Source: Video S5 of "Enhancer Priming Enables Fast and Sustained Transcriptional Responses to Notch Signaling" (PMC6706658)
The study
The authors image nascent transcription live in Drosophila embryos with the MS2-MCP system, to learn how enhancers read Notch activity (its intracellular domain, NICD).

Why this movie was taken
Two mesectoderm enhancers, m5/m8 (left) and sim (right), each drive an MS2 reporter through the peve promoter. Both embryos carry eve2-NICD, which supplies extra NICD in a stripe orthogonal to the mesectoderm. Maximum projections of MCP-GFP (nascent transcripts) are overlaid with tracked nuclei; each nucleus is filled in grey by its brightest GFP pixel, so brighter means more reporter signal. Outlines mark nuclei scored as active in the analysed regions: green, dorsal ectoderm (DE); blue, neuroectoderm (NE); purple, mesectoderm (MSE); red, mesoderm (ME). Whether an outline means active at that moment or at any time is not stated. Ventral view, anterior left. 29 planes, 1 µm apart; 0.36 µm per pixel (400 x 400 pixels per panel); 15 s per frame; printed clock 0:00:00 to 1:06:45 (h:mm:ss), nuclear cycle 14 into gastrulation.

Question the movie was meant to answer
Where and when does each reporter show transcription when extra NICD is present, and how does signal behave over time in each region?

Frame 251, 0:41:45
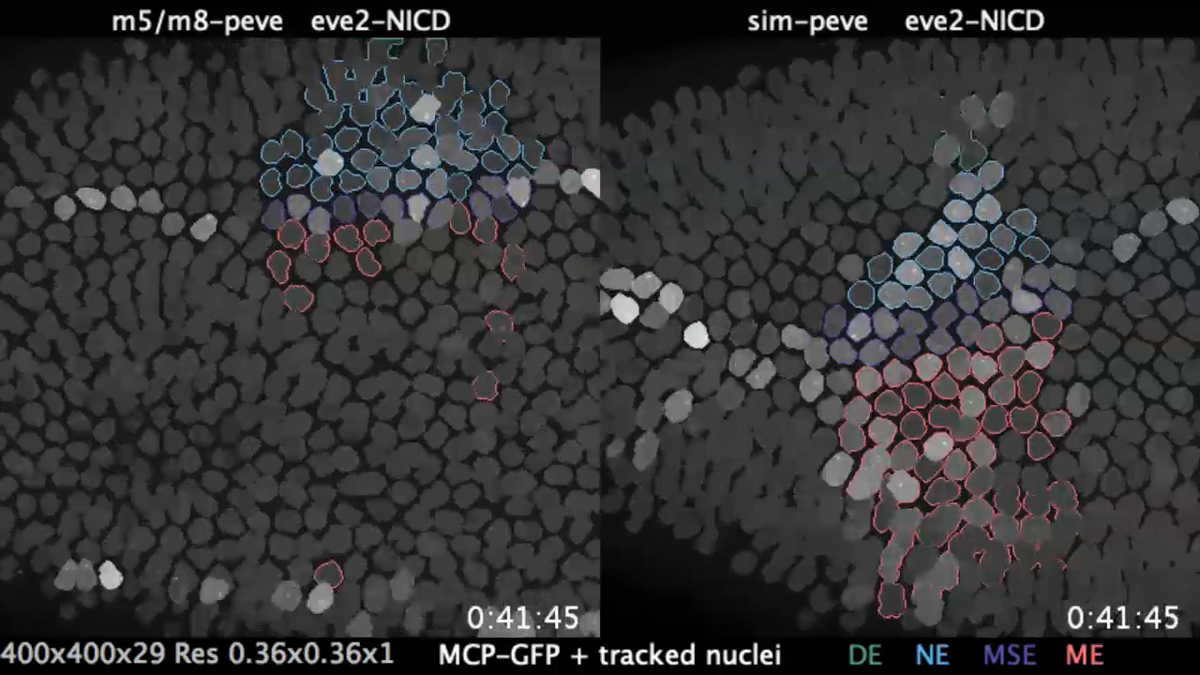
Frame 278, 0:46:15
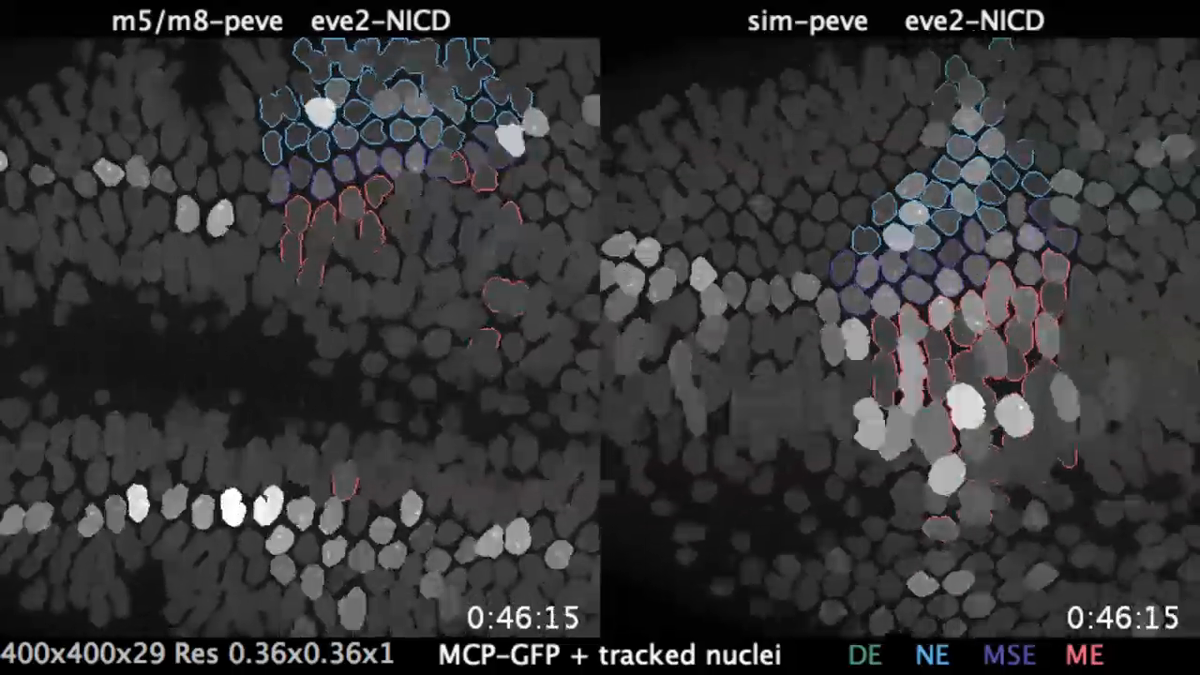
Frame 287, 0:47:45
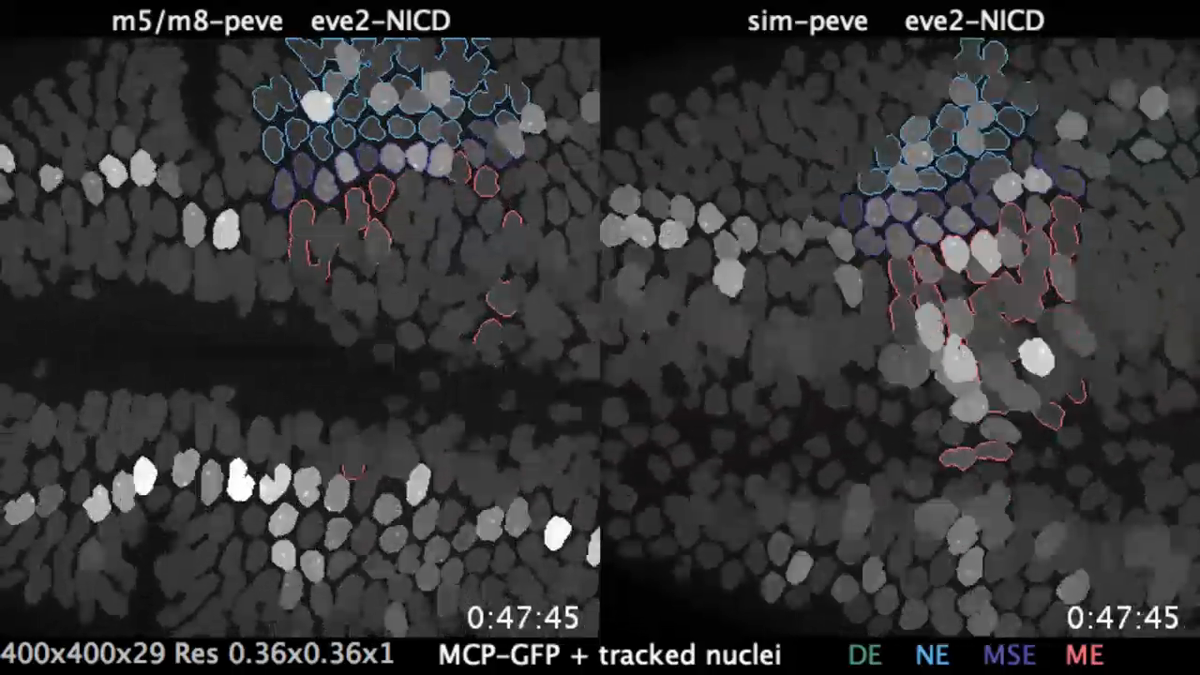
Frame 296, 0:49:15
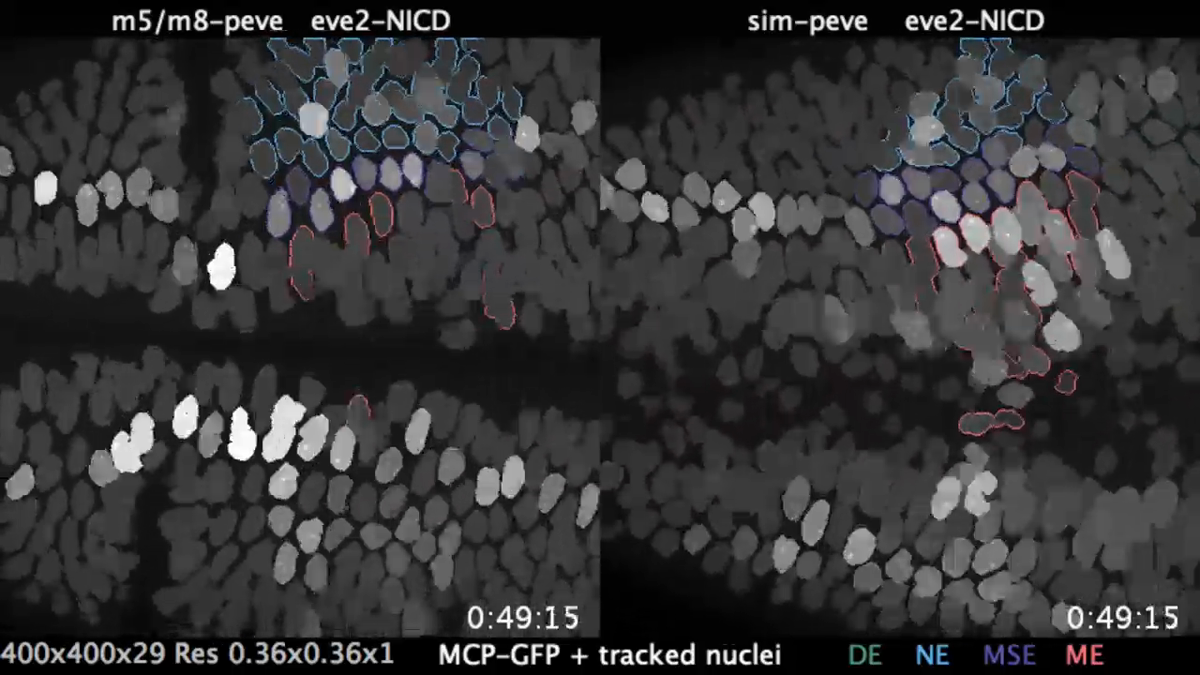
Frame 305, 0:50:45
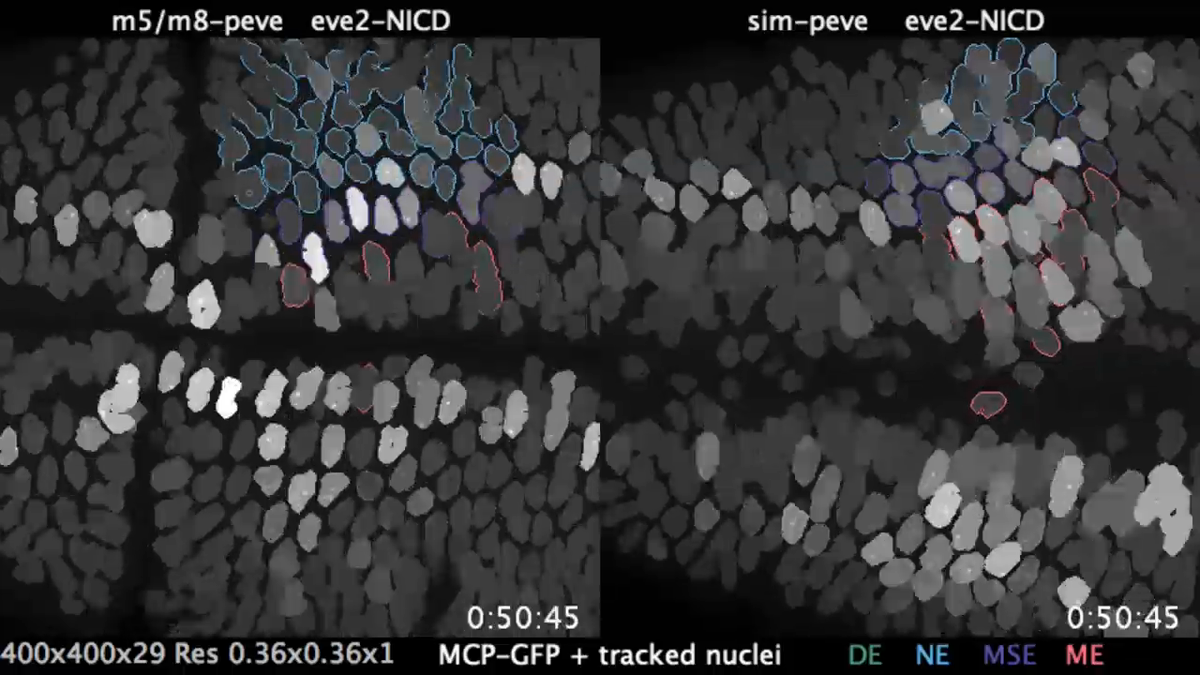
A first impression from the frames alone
Mesectoderm receiving extra NICD appears to fire less than mesectoderm outside the stripe, on both flanks, around invagination. Seen: at about 43 to 48 min the stripe-side mesectoderm is dim inside the outlines, while nuclei in line with it anteriorly and posteriorly are bright. The opposite row seems to show the same pattern: at 47:30 to 49:30 its brightest nuclei lie anterior to, or at the anterior edge of, the level of the raised ectoderm, and nuclei level with the stripe are only moderate. More activator giving less output is the reverse of the simple expectation. Established: the whole-stripe trough and its recovery at gastrulation are reported (PMC9183233). Inference: a bilateral dip confined to the stripe would favour NICD-induced feedback (for example through E(spl) repressors) or cofactor titration over an imaging effect on one flank. The opposite stripe is not outlined, so its limits are my estimate.

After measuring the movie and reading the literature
Late dip under extra Notch: mostly fading early response
In one embryo, all 8 tracked stripe cells on one flank, which switched their reporter on early because of extra Notch signal, were dimmer at about 43 to 47 minutes than the typical untreated cell beside them, but the other flank and a second m5/m8 embryo did not show this clearly, and the paper's averages already plot the fade.

What cannot be tested comes first: NICD level, E(spl) feedback and cofactor limits are not visible in any movie here, and I have one suitable m5/m8 embryo plus one two-allele embryo.

The reader saw extra-Notch mesectoderm firing less than its neighbours on both flanks. Raw spots from Video S3, the same embryo, confirm this on one flank. Stripe cells there are 3.6 times as active as outside cells at 20-30 min, fall to 0.62 at 41-47.5 min, and lead again (1.39) at 50-52 min. All 8 of 8 tracked stripe nuclei lie below the outside median, although 4-5 of 10 outside nuclei are no brighter than the brightest stripe nucleus (grey p=0.027, spots p=0.10). Histone signal gives no sign that they are deeper.

The opposite flank does not carry the claim. Only 2 of 5 (grey) or 3 of 5 (spots) stripe nuclei lie below the outside median. Its overall ratio is low (0.65), and adding two badly tracked edge nuclei gives spots p=0.055 but grey p=0.54. The anterior half of the stripe is bright and the posterior half dim.

No reversal appears in 2 other eve2-NICD embryos. The two-allele m5/m8 embryo fades to the level of the cells behind it; the sim embryo shows no deficit at 40-45 min. Without extra NICD, the same window reads 0.50-0.83 in a sim embryo. This control is mixed: in the m5/m8 embryo the better-sampled flank reads 0.71-1.07, so patchiness alone does not fully account for 0.62.

The best reading is that an early response is fading while neighbours driven by endogenous Notch are still rising, with regional unevenness adding contrast. The source paper plots this: in Fig 3H the m5/m8 mean with NICD falls to about 350-400 units, slightly below wild type at about 43-47 min, and Figs 4A, 6A and S4F replot the trough. PMC9183233 describes the trough and recovery, also without endogenous Notch. PMC8441390 shows sim adapting to sustained NICD, with state-dependent inactivation preferred to feedback.

The shallow published crossing and the 8 of 8 nuclei leave room for a real refractory state, which is why I keep about 25% for suppression or adaptation and 10% for the novel version. Its cause is untested. A bilateral suppression confined to the stripe is not supported.

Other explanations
(1) Real NICD-induced suppression or adaptation, beyond a fade to parity. For: 8 of 8 nuclei on one flank; the published m5/m8 mean dips slightly below wild type; 2x eve2-NICD takes sim below wild type at about 40-47 min and leaves m5/m8 lower after 47 min; sim desensitises to sustained NICD elsewhere. Against: 2 of 5 and 3 of 5 on the other flank, no reversal in 0 of 2 other embryos, trough of m5/m8 itself no deeper with 2x NICD. About 25%. E(spl) feedback and titration are untested; the pm5 promoter gives a shallower trough (about 550 against 350-400), so the depth depends partly on the promoter.
(2) Patchiness or chance alone. For: sim wild-type ratios; overlap of nuclei. Against: m5/m8 wild-type upper flank 0.71-1.07; published multi-embryo crossing. About 30% as the sole cause of the one-flank reversal.
(3) Depth, tint or display. Against: raw spots show it, His-RFP not lower. About 7%.
(4) Falling eve2-driven NICD. Could cause the fade; does not by itself take cells below neighbours. NICD unmeasured; cannot be excluded.
These overlap and do not sum to one.

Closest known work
Nearest: PMC6706658 (source, opened). Same reporters; plots the fade, the trough and the shallow crossing between embryos.
PMC9183233 (opened): same m5/m8 eve2-NICD mesectoderm; two peaks with a trough just before invagination, same with Notch RNAi, trough also in neuroectoderm. No in/out comparison in the passages read.
PMC8441390 (opened): optogenetic NICD; sim decays despite continued nuclear NICD, best fitted by state-dependent inactivation and opposed by Twist; a mesectoderm-like stripe resists. Differs: sim, not m5/m8.
PMC8543148: found in search, not opened.
Left as new: only the within-embryo comparison, clear on 1 of 2 flanks of one embryo.

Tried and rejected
Outline tint or fill: rejected, raw spots show it. Depth: not supported. Whole-stripe ratio of 0.65 as proof of a bilateral dip: rejected, halves disagree and nuclei do not separate. Video S3 as a repeat: same embryo. Searched low windows in wild type as the only control: replaced by the fixed stripe window, which weakened the patchiness argument for m5/m8 and kept it for sim. The m5/m8 wild-type lower flank was little use early (23 spots, ratio 6.2-6.9). Whole-field sums for S4 and S6 mix tissues and were not used. The kymograph time axis is uneven; only binned numbers are used. The sim panel was measured by grey fill only.

